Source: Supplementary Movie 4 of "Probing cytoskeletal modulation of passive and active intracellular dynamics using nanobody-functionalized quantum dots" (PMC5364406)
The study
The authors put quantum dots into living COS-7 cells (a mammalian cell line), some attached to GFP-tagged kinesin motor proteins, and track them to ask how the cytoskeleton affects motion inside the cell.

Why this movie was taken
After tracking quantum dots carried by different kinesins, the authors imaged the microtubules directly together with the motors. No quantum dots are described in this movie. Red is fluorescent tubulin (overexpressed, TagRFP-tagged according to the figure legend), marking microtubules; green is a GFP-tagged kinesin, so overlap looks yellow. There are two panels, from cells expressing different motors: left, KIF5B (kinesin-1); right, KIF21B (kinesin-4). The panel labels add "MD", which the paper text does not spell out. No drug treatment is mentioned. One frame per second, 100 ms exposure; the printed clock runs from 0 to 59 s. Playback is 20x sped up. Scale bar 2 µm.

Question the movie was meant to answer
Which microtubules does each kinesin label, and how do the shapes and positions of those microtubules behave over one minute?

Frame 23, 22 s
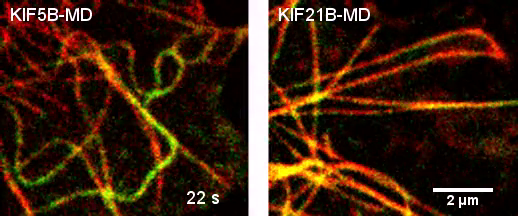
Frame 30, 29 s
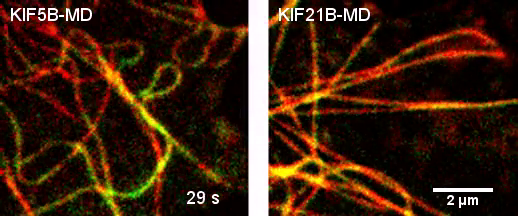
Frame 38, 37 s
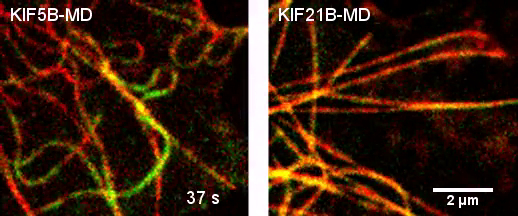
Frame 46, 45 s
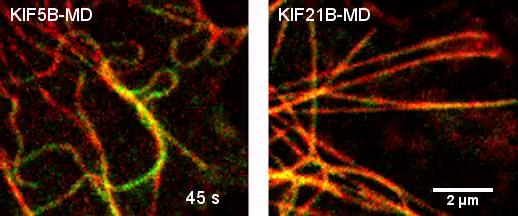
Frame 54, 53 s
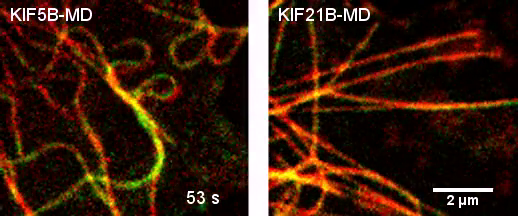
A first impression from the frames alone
A motor-rich microtubule closes into a loop, tightens and reopens while its neck stays at or near the bundle. Seen: an open trough crosses its own limbs at about 17-21 s, shrinks to a teardrop, then widens again from about 47 s to 59 s. The neck stays at nearly the same place on the bundle. Known: a free microtubule is stiff and should spring open, so a micron-scale loop needs constraint or continuing force. Inference: the neck acts as a slipping clamp (motors or crosslinkers) that lets length feed in and out, so loop size would report a changing balance between elastic recoil and sliding force. Tilting of the loop out of the focal plane could mimic part of the area change, so contour length matters more than area.

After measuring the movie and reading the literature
Wavy microtubule pinches into loop beside bundle
In one living cell, one bent kinesin-1-coated microtubule pinched into a small loop, probably because part of it came to lie along a neighbouring bundle, and later partly reopened; the paper already traces this filament but does not describe the loop.

This is one loop, in the only KIF5B cell shown. The decisive tests (lattice marks, a z-stack, a motor-dead control) cannot be run on this movie, and the one runnable test of the preferred explanation was mixed.

A wavy, motor-coated microtubule runs from an upper-left hook, through a trough and an arch, onto a straight bundle. By 21-27 s the trough has met the opposite limb and the arch is a closed teardrop. Enclosed contour falls from 3.6 to 2.8-3.0 um and is 3.6 um again at 59 s. An independent hole area goes 1.03, 0.26, 0.37 um2. Drift is about 0.05 um and tracer scatter is small. The closing is firm; the reopening is late and partial, and loop width does not show it. The limbs touch without a demonstrable crossing, and the neck travels about 0.75 um before settling near 38 s.

As the trough leaves open cytoplasm, kinesin signal on the bundle between hook and loop about doubles and stays high, while a control stretch below the neck is flat in raw units. The simplest reading is that the left limb came to lie along the bundle; a pinched loop then follows from geometry. From 27 to 46 s the loop loses about 1 um while summed contour holds at 14.7-14.9 um. Two results count against this reading. Tubulin signal rises only briefly, although a captured microtubule should add some. Summed contour also grows by about 2 um over the movie, so length slides in, comes into focus, or the hidden segment is misjudged. I put lateral capture at about 50%.

The visible motor is a poor candidate for a clamp: the construct is KIF5B(1-807), and KIF5B sliding in beta cells needs a tail site at residue 892. Endogenous motors or crosslinkers are untested. Imaging used one plane, so tilt may contribute, and a neighbouring straight filament shortens as the loop reopens. Loop size therefore cannot be read as a force balance.

The paper's Fig. 3f arrows this filament and traces it to 50 s, closing included, as undulation; Fig. 4 does not show it. The nearest paper opened shows bends forming against transient pinning points and relaxing within about a minute, with lattice marks; kinesin-1 sliding is linked to looping. What remains new is one narrow-necked loop beside a bundle: a single example of known behaviour.

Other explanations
1. Slipping clamp (first reader), about 15% with KIF5B-GFP as the clamp. For: loop contour falls and regrows with feet nearly fixed after 38 s. Against: earlier the neck moves about 0.75 um; KIF5B(1-807) ends before residue 892, the tail site needed for KIF5B-driven sliding in beta cells. Endogenous kinesin-1, dynein or other crosslinkers remain possible and untested.
2. Motors redistributing along microtubules already in the bundle, with the left limb lost from focus, about 10%. For: green rises with little lasting raw red rise. Against: green advance coincides with the strand reaching the bundle.
3. Tilt or focus change as main cause, about 15%. For: one z-plane; broken apex in frames 38 and 42; hook and loop both lengthen after 50 s. Against: no steady apex dimming while the loop shrinks (weak, bleach-corrected).
4. Passive mechanical change around the loop, about 10%, mainly for reopening: the straight bundle extension shortens after about 42 s and the bundle bends. Timing only; automated tip tracking failed late.
5. Drift, splice or tracing artefact: <2%.

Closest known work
Nearest, PMC4790857 (opened by passages): in LLC-PK1 cells, bleached marks show microtubule bends forming by transport of length toward transient pinning points (typically <1 min) and relaxing on release or away from an intact pin; dynein implicated. Same: a bend that forms and relaxes within a minute against a near-fixed point. Differs: it has lattice marks, perturbations and many bends. What is left as new here: a narrow-necked loop beside a bundle, with motor signal appearing on the bundle, once.
PMC12582565 (opened by passages): KIF5B tail-dependent sliding; functional motor or kinesore gives bending and looping. Differs: fixed-cell loops, tail-containing motor.
PMC4657045 and PMC13159159 (search openings only): kinesin-driven buckling in vitro.
PMC5364406 (source, opened): same filament, called undulation.

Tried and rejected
Against my reading: raw red on the bundle returned to baseline after 32 s; total contour rose about 2 um instead of staying constant; the control bin, normalised to panel brightness, also rose slightly (G 23.8 to 26.1-26.8, p=0.009), so normalised p values are not specific; some red pixels in the bundle are saturated (about 4% near the neck), which slightly blunts the red test.
Against reopening: loop width shows none (p=0.46) and foot-to-foot length 40-46 vs 53-59 s is not significant (p=0.16; the first window is still shrinking); fixed-strip limb separation recovers only at the end.
Rejected: strict limb crossing; a neck fixed throughout. Unusable: hook length and total at 54 s (tracer detour), hole-area frames 5 and 16 (leaks), late automatic tip tracking and limb separation before 25 s. Searches for microtubule loop closing gave no direct precedent; open-access abstract search cannot prove absence.

